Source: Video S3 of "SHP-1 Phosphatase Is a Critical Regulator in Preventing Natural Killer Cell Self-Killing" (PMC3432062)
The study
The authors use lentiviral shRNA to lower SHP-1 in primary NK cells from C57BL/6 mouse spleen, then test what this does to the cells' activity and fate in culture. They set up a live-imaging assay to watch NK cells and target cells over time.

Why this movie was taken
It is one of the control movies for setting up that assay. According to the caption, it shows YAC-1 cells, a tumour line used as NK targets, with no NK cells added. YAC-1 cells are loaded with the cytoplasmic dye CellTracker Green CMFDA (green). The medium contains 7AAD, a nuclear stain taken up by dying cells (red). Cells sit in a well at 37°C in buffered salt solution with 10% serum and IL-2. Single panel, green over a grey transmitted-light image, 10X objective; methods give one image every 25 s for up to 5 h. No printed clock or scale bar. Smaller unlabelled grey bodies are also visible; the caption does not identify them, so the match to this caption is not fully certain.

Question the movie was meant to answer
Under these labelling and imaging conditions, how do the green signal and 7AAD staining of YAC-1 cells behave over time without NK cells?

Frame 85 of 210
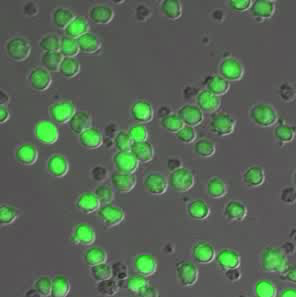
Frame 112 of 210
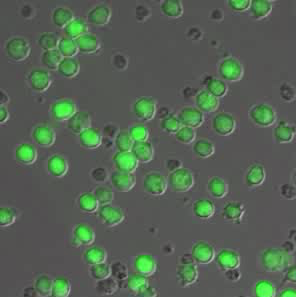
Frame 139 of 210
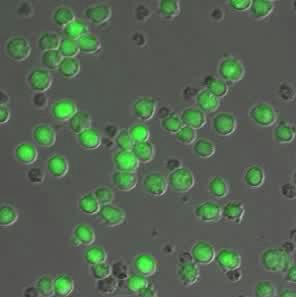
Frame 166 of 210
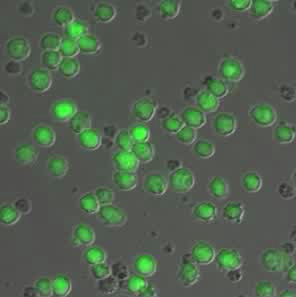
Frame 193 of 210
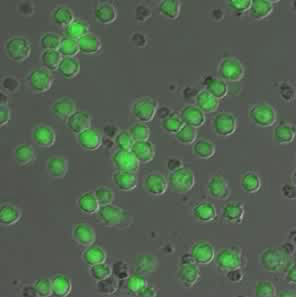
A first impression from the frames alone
All-or-none CMFDA loss in bright cells, starting only after about half an hour and not followed by visible 7AAD. Frames: bright cells keep their dye, then fall to a dim residue, mostly within one 25 s interval, staying in place (notes: 76, about 107, 123, 133, 157, 161, 185 and two at 193). None is recorded before frame 76. No nucleus turns clearly 7AAD-positive, even up to an hour later. Knowledge: bleaching and dye export are gradual, and a lasting breach should admit 7AAD. Inference: a threshold failure, perhaps from accumulated light dose scaling with dye load, opens a pore that passes small dye conjugates and then reseals or stays too restrictive for 7AAD. This dye-loss-without-death-stain state is not predicted by the background and would mimic killing.

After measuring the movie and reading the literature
Bright tumour cells abruptly empty in killer-free control
In a control movie with no added killer cells, six of 49 tracked tumour cells, all among the most brightly dyed, lose dye and optical outline within about one frame, which looks like sudden bursting although the paper calls every cell viable; the cause is untested.

The first reader proposed that bright YAC-1 cells lose CMFDA through a threshold pore that excludes 7AAD. The sudden losses are real in a minority of cells; the pore is not established, and neither is the cause.

Missing tests come first. No working 7AAD control, unilluminated field, undyed YAC-1, z-stack or unclipped green is available. Death and cause are therefore inferred.

What is seen: of 49 tracked cells most fade gradually. Six lose 33-66% of displayed green in one frame between 123 and 193 and stay low. Two swollen cells lose dye over several frames, one after extruding a dye-filled bleb. The six are among 18 cells saturated early; none of 28 others steps. Yet 10 of those 18 never step, which speaks against a simple threshold in dye load, and clipping hides the real load.

In 6 of 6 sharp events the DIC edge falls to 31-63% with the dye, below the 1st percentile of 161 non-event windows. The two softer losers keep their edge. Dye and refractive contrast vanishing together for good is best read as rupture, about 70%. Some measurements go the other way: none of the six turns red; no ring of escaping dye was detected; background green begins to rise at frame 71-81, before the first sharp loss; and the edge measure rests on compressed overlay colours.

The missing red carries little weight. Red background is about 1 unit here against 19-24 in Video S1; no body in this movie shows sustained red; the published 7AAD panel is nearly black. In S1, two near-stationary YAC-1 cells empty abruptly; one then reddens from about 10 to 23 units, while the other's rise spans a display jump. That is one clean example, with killers present.

Codec refreshes do not match the drops. Matching the stamped late panel by eye suggests about 34 s per frame, so sharp losses start near 70 min, not half an hour.

The paper says there was no loss of green at all. Its Figure S2B shows dimming without comment. Sudden release of a soluble cytosolic probe is a known sign of necrosis (PMC5253725); what remains new is its occurrence in six cells of a control described as loss-free. Light damage through the dye (about 45%) and spontaneous death (about 35%) are both possible. The modest lesson: this control does not demonstrate full target survival, and dye loss can occur with no NK cells added.

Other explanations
Selective or resealing pore (first reader): 15%. For: 0 of 8 red, no plume. Against: edge loss without recovery in 6 of 6; 7AAD readout unvalidated.
Focus loss: 6%. For: blurred outlines afterwards, no z-stack. Against: one-frame steps at five different times, same position, neighbours sharp in the crops seen.
Codec or splice: 4%. Against: a check timing. Colour crosstalk could inflate the edge change.
Bleaching or scaling: under 3% for steps; plausible for gradual fading of most cells.
Other or mixed: about 2%.
Rival causes of rupture: spontaneous death in buffered salt, about 35%, favoured by early blebbing cells and 10 surviving bright ones; attack by unlabelled lymphocytes, about 5%: small grey bodies are unidentified, one passes cell 7 around f127 about 30 frames before its loss; contacts were checked only in sampled frames, not continuously. The remaining 15% is unknown cause.

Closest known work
Nearest: PMC5253725 (opened): single necrotic cells suddenly release a soluble cytosolic probe. Same sign; differs in using a genetically encoded protein in drug-treated cells. Left as new: only that it occurs in 6 of 49 CMFDA-loaded YAC-1 cells in an NK-free control described as loss-free.
PMC9043813 (opened): primary necrosis of lymphoid targets as parallel loss of fluorescence; caused by T cells.
PMC2939899 (opened): illuminated photosensitiser-loaded cells permeabilise within minutes; strong photosensitiser and PI-positive, unlike here.
PMC11567556 (opened): imaging light and dyes cause damage; no single-cell dye loss.
PMC12384366 (opened): optical rupture and loss of outline; ethanol-induced.
PMC4820656 (opened): target death by calcein loss, spontaneous death a few percent.
The searches found no report of abrupt CMFDA loss in NK-free YAC-1; they cover titles and abstracts only.

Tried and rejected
Codec refresh, splices and duplicates; global dimming at f75-76 (transmitted-light jump, control green unchanged). Pixelwise step detection mostly flagged moving cells and was replaced by tracks. Dye ring around sharp drops: none. Time-averaged red map: compression noise only. f133 event: not found.

